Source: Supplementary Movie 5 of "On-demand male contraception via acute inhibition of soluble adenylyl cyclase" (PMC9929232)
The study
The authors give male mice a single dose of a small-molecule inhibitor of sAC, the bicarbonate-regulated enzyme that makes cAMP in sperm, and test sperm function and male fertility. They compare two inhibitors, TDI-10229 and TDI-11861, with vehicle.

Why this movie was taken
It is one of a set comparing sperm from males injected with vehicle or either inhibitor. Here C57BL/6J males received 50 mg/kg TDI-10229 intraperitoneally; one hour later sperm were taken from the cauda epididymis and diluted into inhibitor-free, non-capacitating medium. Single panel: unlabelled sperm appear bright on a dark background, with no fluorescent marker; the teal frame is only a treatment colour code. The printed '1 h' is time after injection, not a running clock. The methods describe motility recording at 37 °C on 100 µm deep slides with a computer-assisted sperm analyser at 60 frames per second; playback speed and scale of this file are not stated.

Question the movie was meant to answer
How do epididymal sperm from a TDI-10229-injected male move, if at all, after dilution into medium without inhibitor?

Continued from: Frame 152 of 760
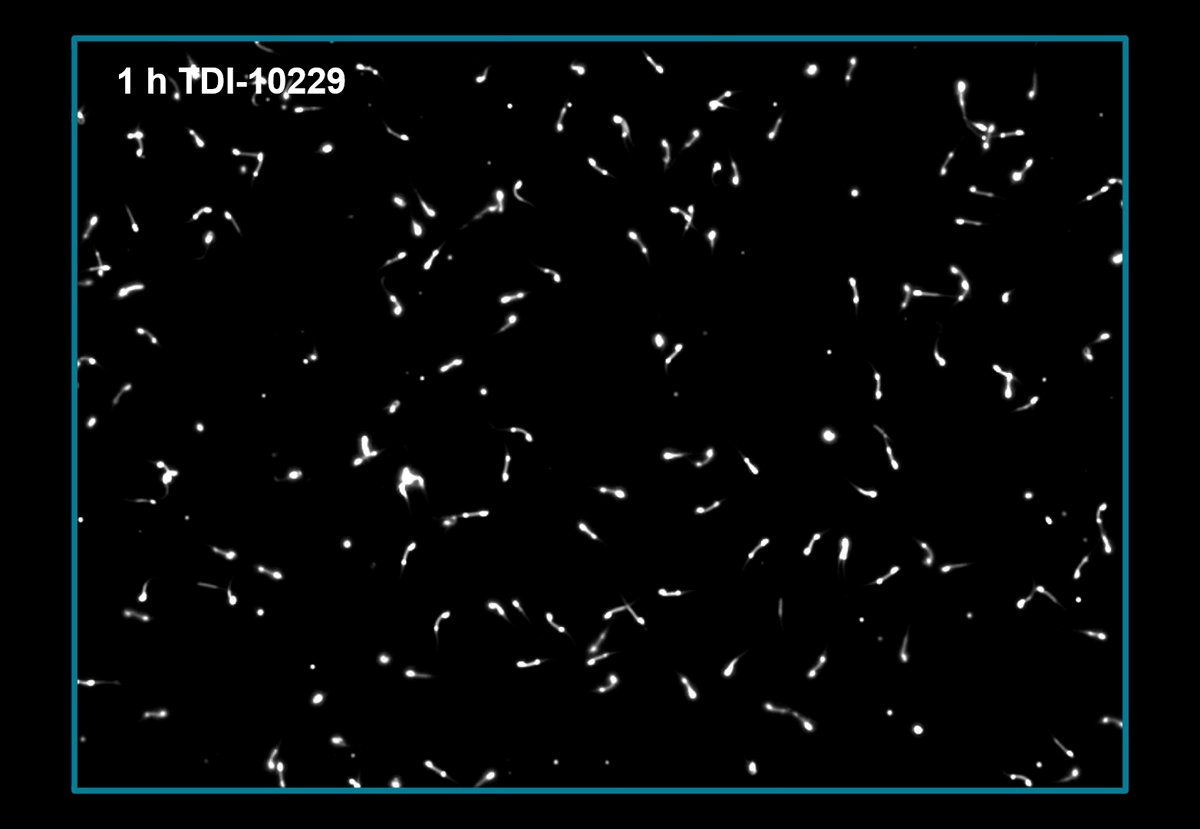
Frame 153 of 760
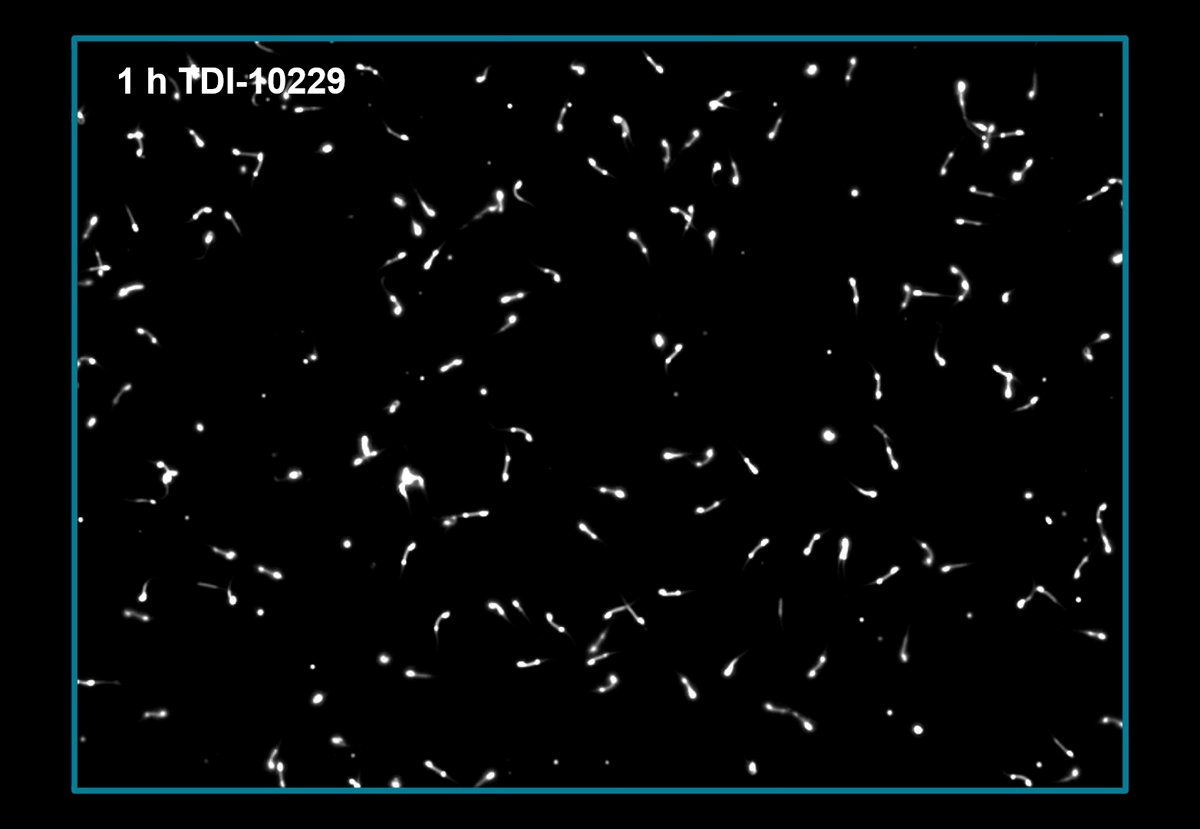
The sperm show no visible change over this step: swimmers and stationary cells alike keep the same positions, headings and midpiece bends, so both pictures are probably one and the same image at the start of the restarted bout. Beating flagella would not all pause together at different phases of their strokes. Losing cAMP would not do this either, because PKA targets have to be dephosphorylated before the beat fades, and cells would slow at different times. Even stationary cells would normally jitter slightly.

One repeated picture is therefore not a pause in motility, and the swimmers have not become immotile. A curved midpiece here is a stroke caught midway and cannot be called fixed. The evidence for sAC-supported motility after TDI-10229 dilution remains the brief swimming seen earlier, and this step neither strengthens nor weakens it.

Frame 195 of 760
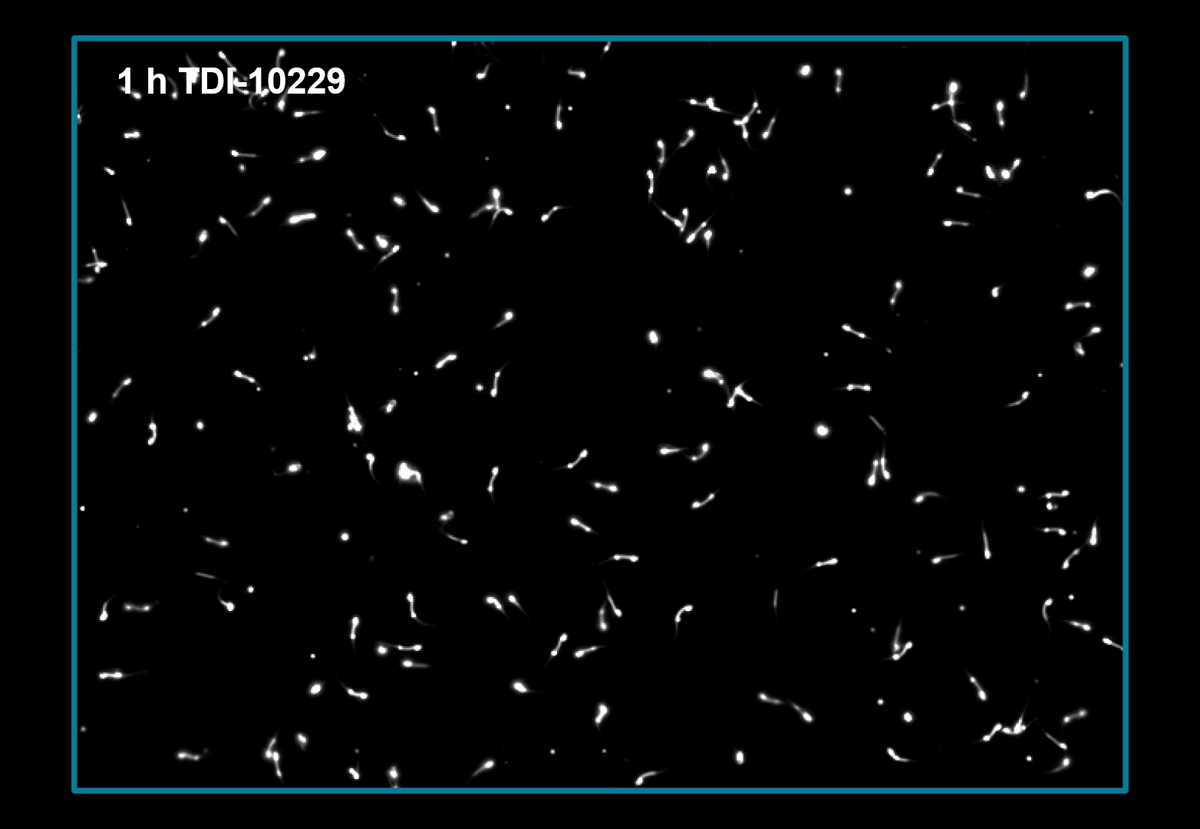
The sperm swim through the bout again from its beginning, so the restart seen at frame 152 was real and the flagella never stopped. Static cells shift back inward together, because only the first, damaged part of this replay is slightly enlarged.

Dynein-driven bends again produce travel. Right of centre, two swimmers meet in a V, separate and carry on in the same general direction, so that contact did not bind them. In the lower right, another swims onto a stationary sperm and ends lying across it, while the low immobile pair stays unchanged. Damaged images early on make some midpiece bends unreadable, but the later swimming is clear.

That lower-right encounter and the upper-middle crowding match earlier passes, so this is the same episode replayed. It fits working sAC–cAMP–PKA signalling once TDI-10229 is diluted, but adds no independent evidence of how long motility lasts. The crowd probably combines swimmers whose paths cross there with cells that stay put.

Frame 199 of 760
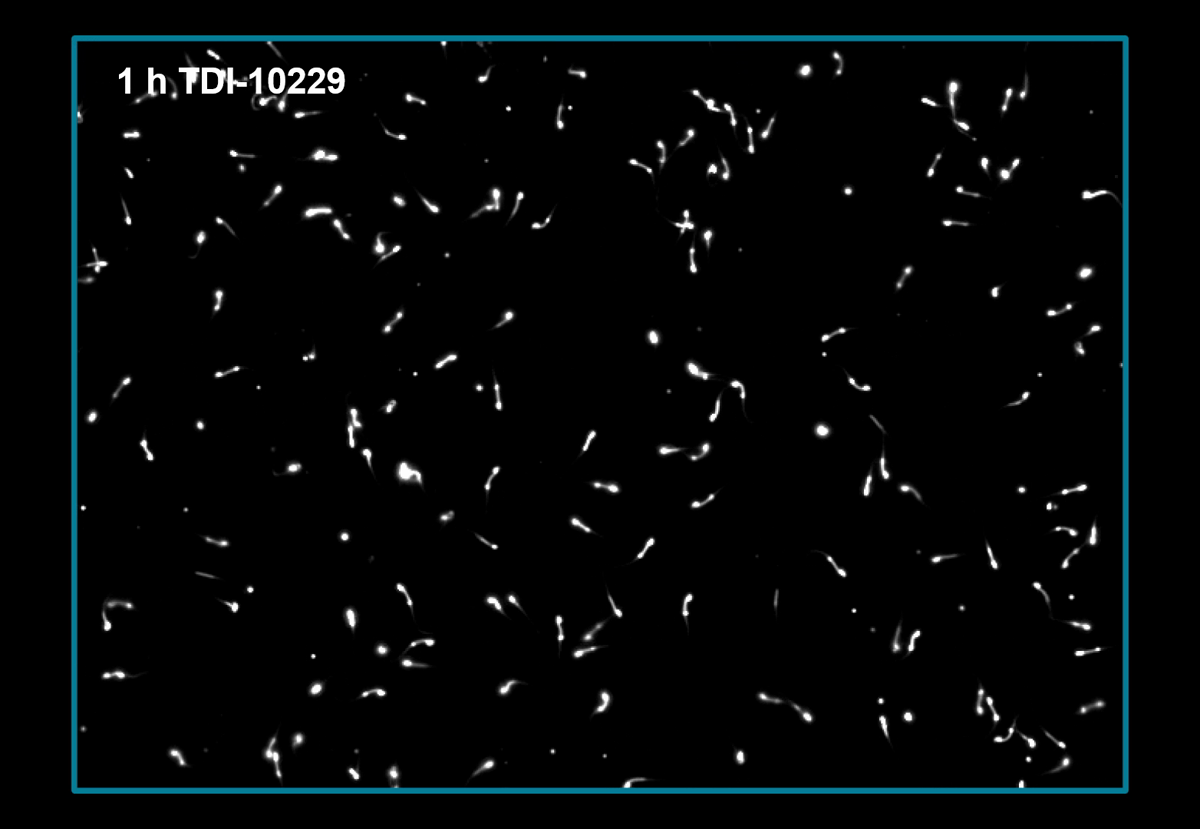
The flagella carry through roughly one bend change over this short interval, and that is enough to pull several touching groups apart. Near the centre, one swimmer's midpiece goes from straight to arched and back to straight as it turns and advances. To its right, another's deep bend opens out. Above them, three entangled sperm separate as one swims clear, and crossed cells at lower right also part, so dynein thrust exceeds any adhesion at these contacts. That argues against stable agglutination there, whereas the bright clump and the straight-and-curved pair nearby hold together.

Coordinated bending and travel again fit sAC–cAMP–PKA signalling working after TDI-10229 dilution, but within a replayed bout this adds nothing on duration.

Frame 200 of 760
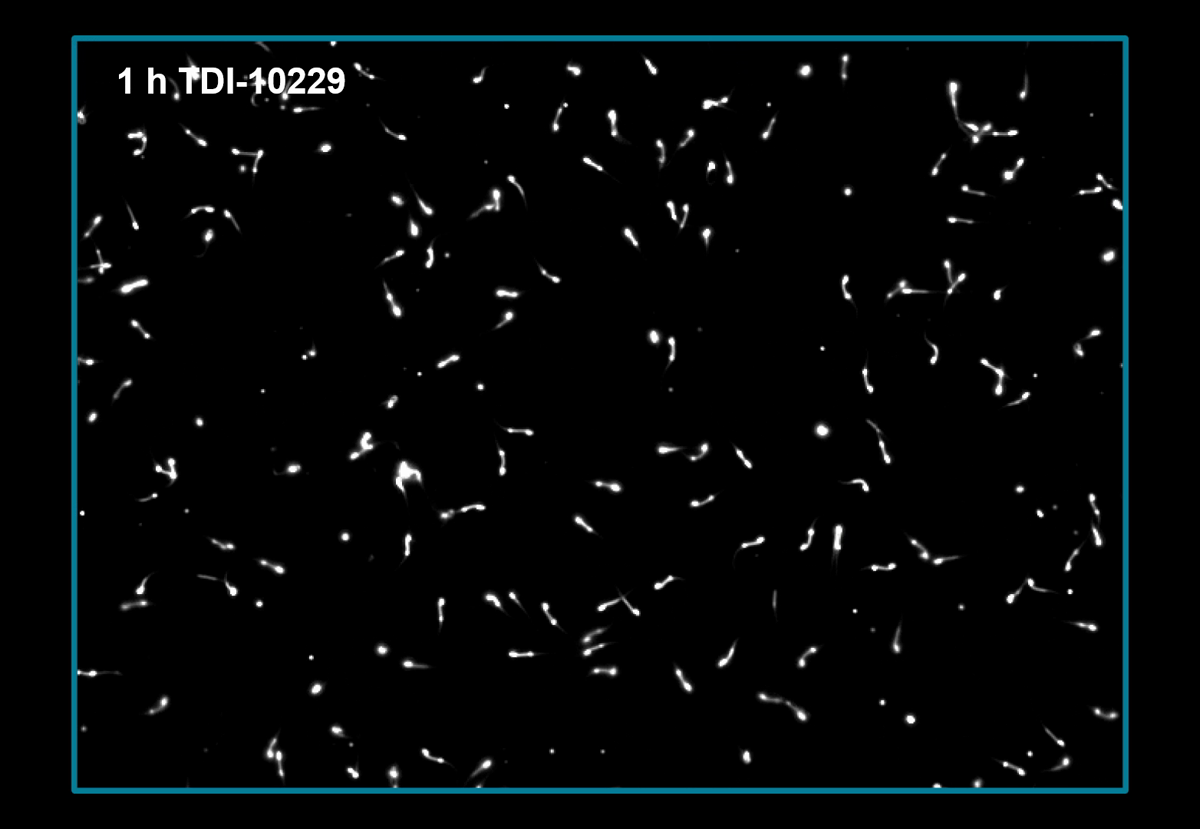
The swimmers have not suddenly sped up: nearly all of them change place and heading at once, far beyond what a single flagellar stroke could drive, so the recording has restarted, as at frames 48 and 140. The upper-middle sperm are dispersed again, and one lies beside the bright clump, as noted at frame 48.

Read as end against start, the jump shows what dynein-driven swimming achieves in one short bout. Swimmers redistribute across the field, while suspended particles shift only slightly in varied directions, so neither flow nor diffusion carries the sperm. The sperm beside the clump begins with its head against it and ends about two midpiece lengths away, so that contact was not firm agglutination, though so small a net move could also be a cell swinging about a tether. The low pair and several single cells keep both place and midpiece shape.

This fits sAC–cAMP signalling working after TDI-10229 dilution, but adds no new duration of motility.

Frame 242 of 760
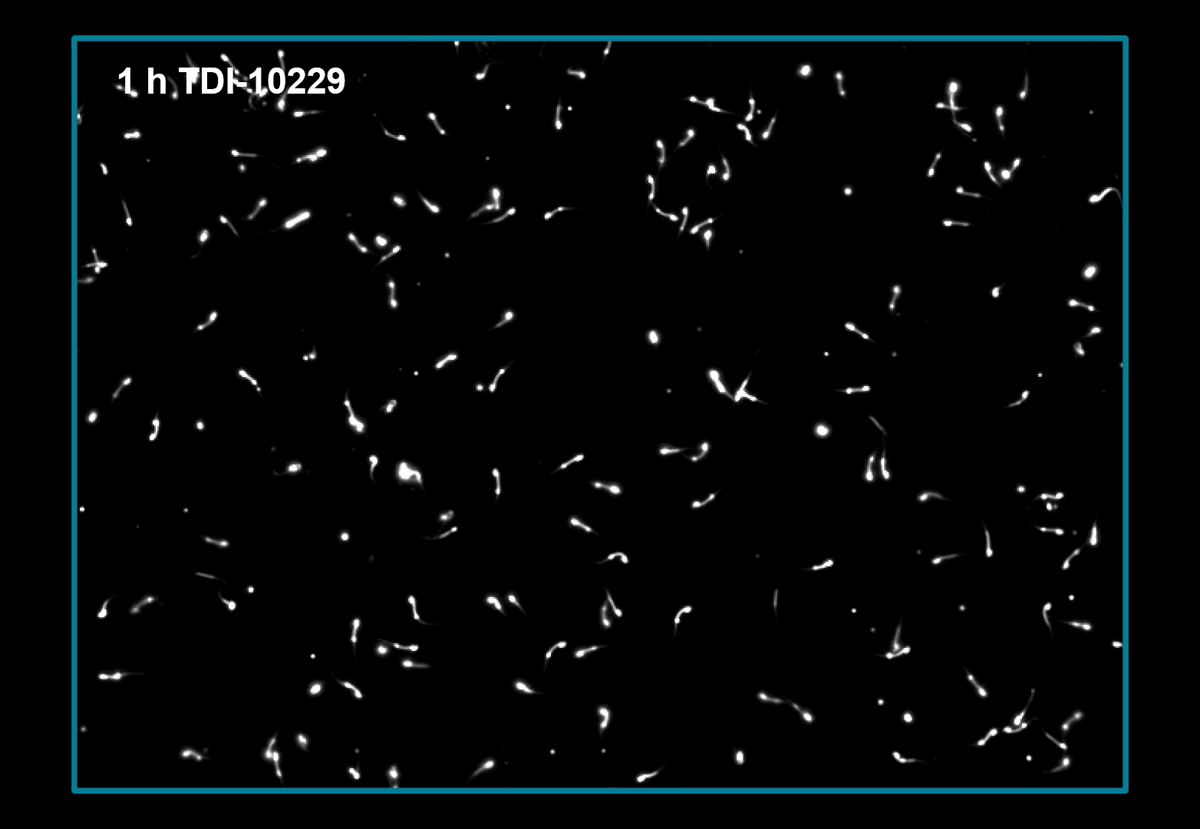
Dynein-driven beating again carries the motile sperm steadily through the field, but the lower-right swimmer reaching a stationary cell, the V that forms and opens, and the upper-middle gathering match the earlier pass, so this is the same episode replayed. It adds nothing on how long motility lasts.

In the upper-middle group, several sperm hold place and heading from start to end, and a few swimmers join them. The resident cells may be stuck to the glass or immotile, and attraction need not be involved.

Right of centre, a sharply angled sperm keeps its faint distal segment fixed while its midpiece swings and shifts slightly, probably a tethered cell or a weak beat. Just above it, another sperm turns on the spot through most of a circle, with its midpiece bending as it goes, so this one is clearly beating though it does not travel. A swimmer reaches the angled cell and ends alongside; another crosses the low pair and moves off. Free sperm still convert bends into travel, consistent with sAC–cAMP–PKA signalling working after TDI-10229 dilution.

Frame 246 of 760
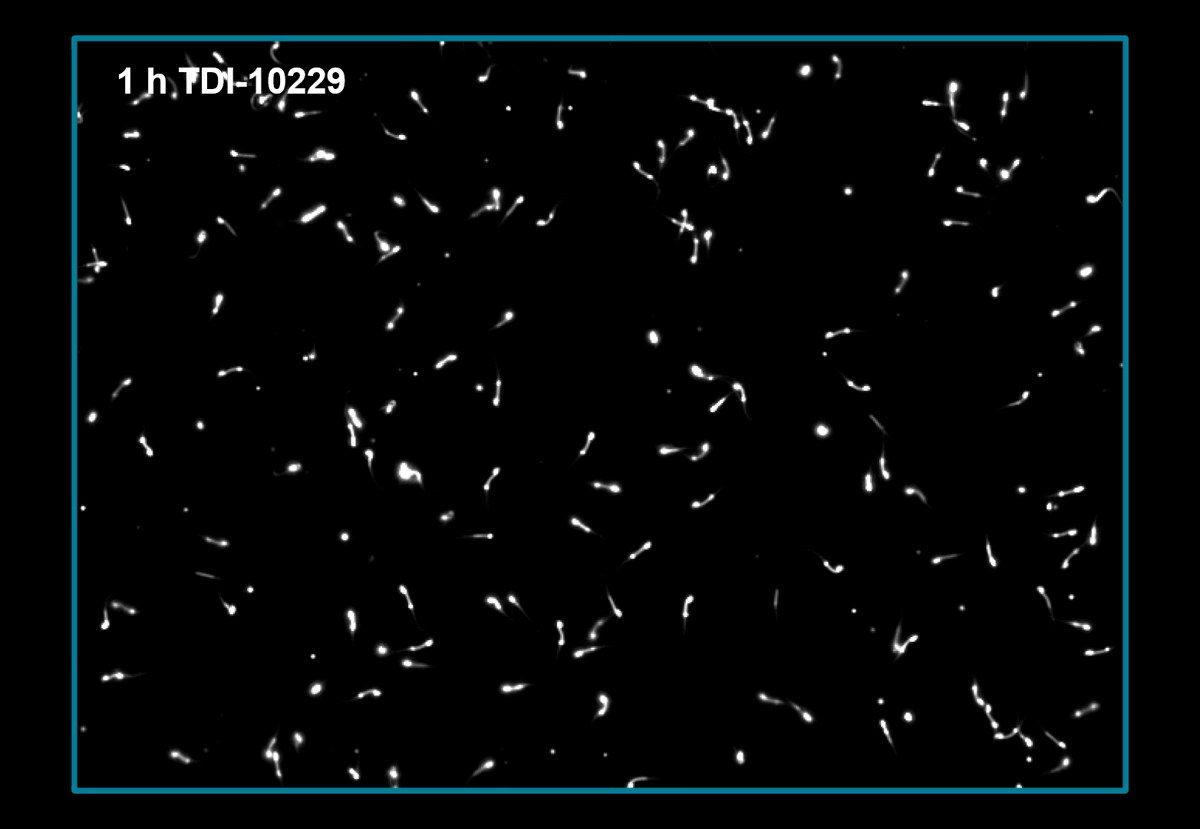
The motile sperm keep bending their flagella through this short interval, each at its own phase. Near the centre, one sperm opens a tight arch into a straight midpiece and advances headfirst, while a neighbour swings its midpiece to a steeper heading. Most single cells that were static earlier do not move.

The swimmer that had come alongside the sharply angled sperm begins to draw away from it, though the two still lie close together, so that contact looks transient but is not yet over. At lower right, several sperm now form a short chain, more likely crossing cells than agglutination, since they arrive separately.

Each cell completes only part of a stroke here, which again fits dyneins switching sides independently in every axoneme. The beating remains consistent with sAC–cAMP–PKA signalling after TDI-10229 dilution, without new evidence on duration.

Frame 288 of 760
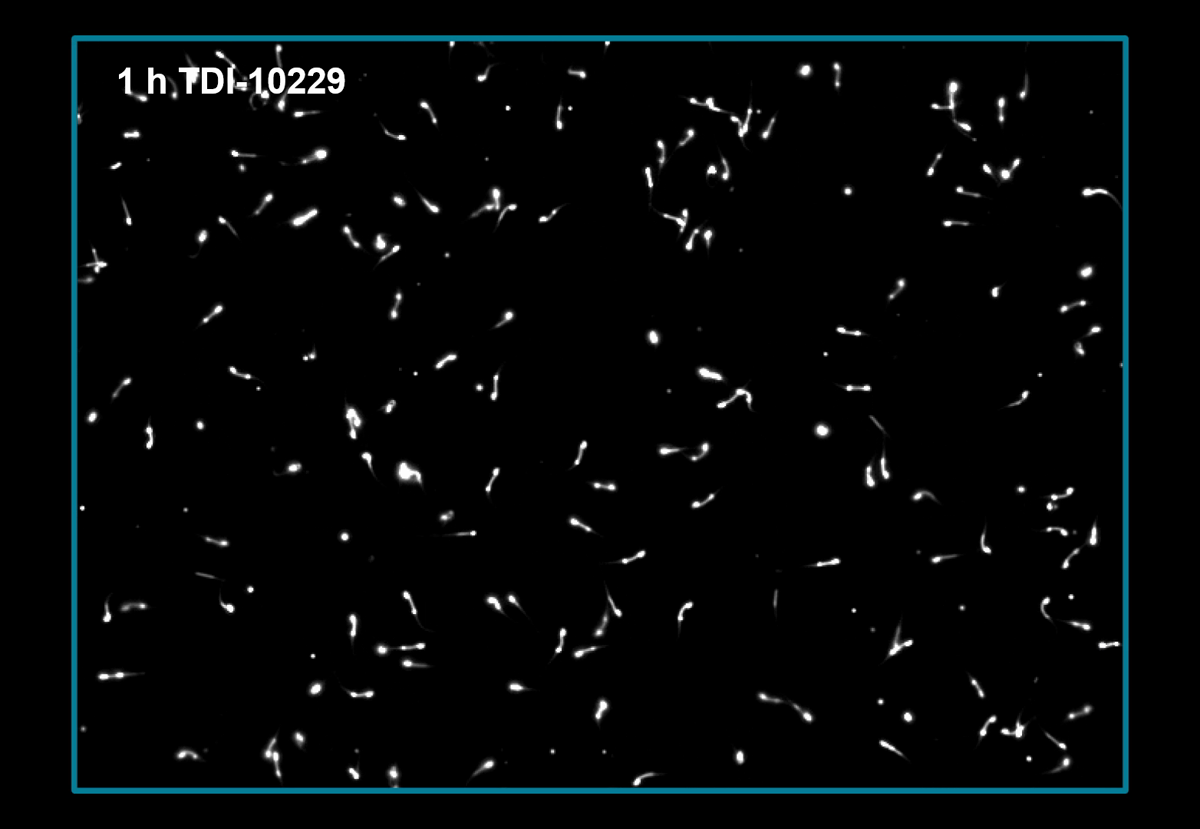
The motile sperm go through the same bout again, with dyneins alternately bending the midpieces and driving the cells across the field. Right of centre, two swimmers come side by side, form a V, separate and travel on up past the static straight-and-curved pair. Their thrust therefore overcomes whatever adhesion that brief contact produced. Another swimmer crosses the low pair and leaves, while the pair and several nearby single cells hold place and shape.

The population ends almost where it stood at frame 246, but with different midpiece bends: one swimmer near the bottom centre is straight instead of arched. This is probably a slightly earlier moment of the replayed bout, so the difference is part of a stroke, not a change in motility.

The sharply angled sperm keeps its distal segment anchored while its midpiece shifts only slightly, consistent with tethering or a weak beat. The bout still fits sAC–cAMP–PKA signalling recovering after TDI-10229 dilution, but its repetition does not show how long that lasts.

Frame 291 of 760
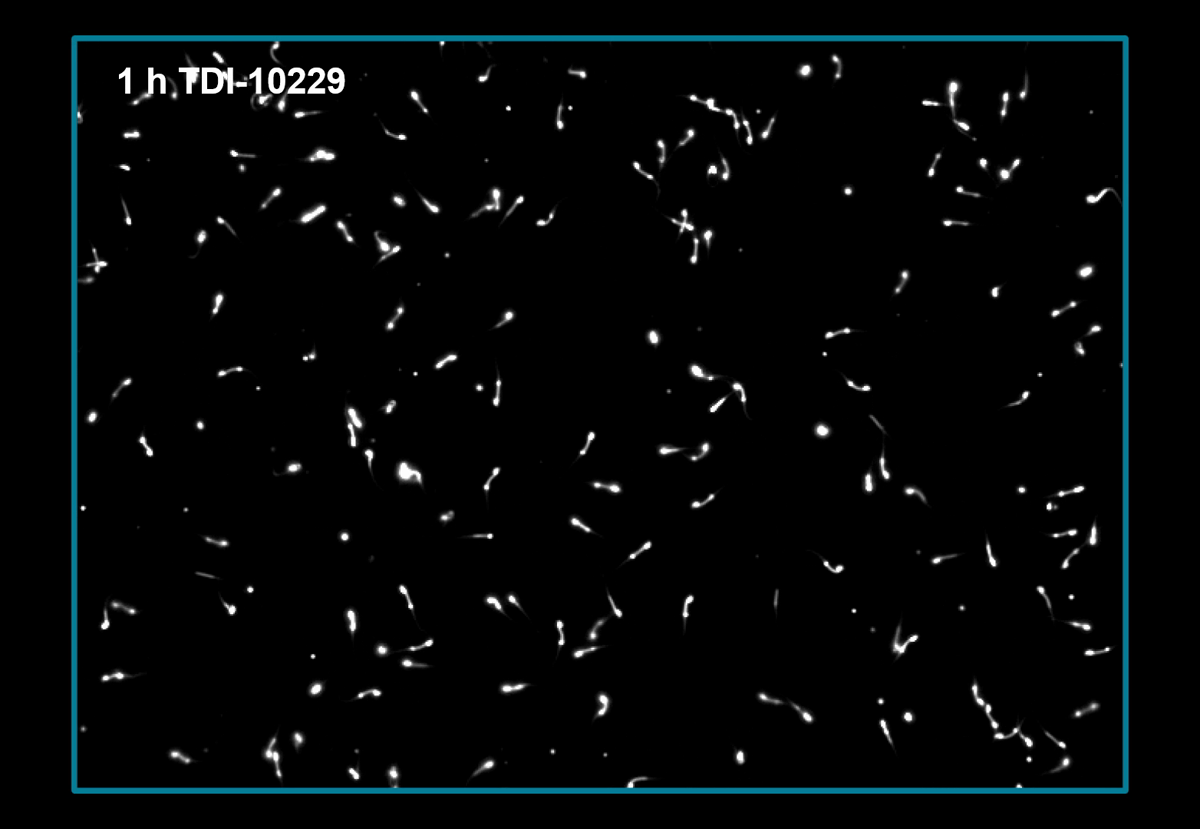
The motile sperm carry through about half a bend in this short interval, each at its own phase, as expected if dyneins in every axoneme switch sides independently. Right of centre, two nearly straight swimmers arch their midpieces, while three toward the right side open from a curve or hook to straighter shapes. Most move only a fraction of a midpiece length, so this is a single partial stroke; the low pair and several nearby single cells keep place and shape.

In the lower right, swimmers come end to end into a short chain, matching the one at frame 246. That supports my reading of frame 288 as a slightly earlier moment of the same bout. The chain is probably cells crossing, but no separation is seen here, so adhesion is not excluded.

The strokes again fit working sAC–cAMP–PKA signalling after TDI-10229 dilution, without independent evidence of duration.

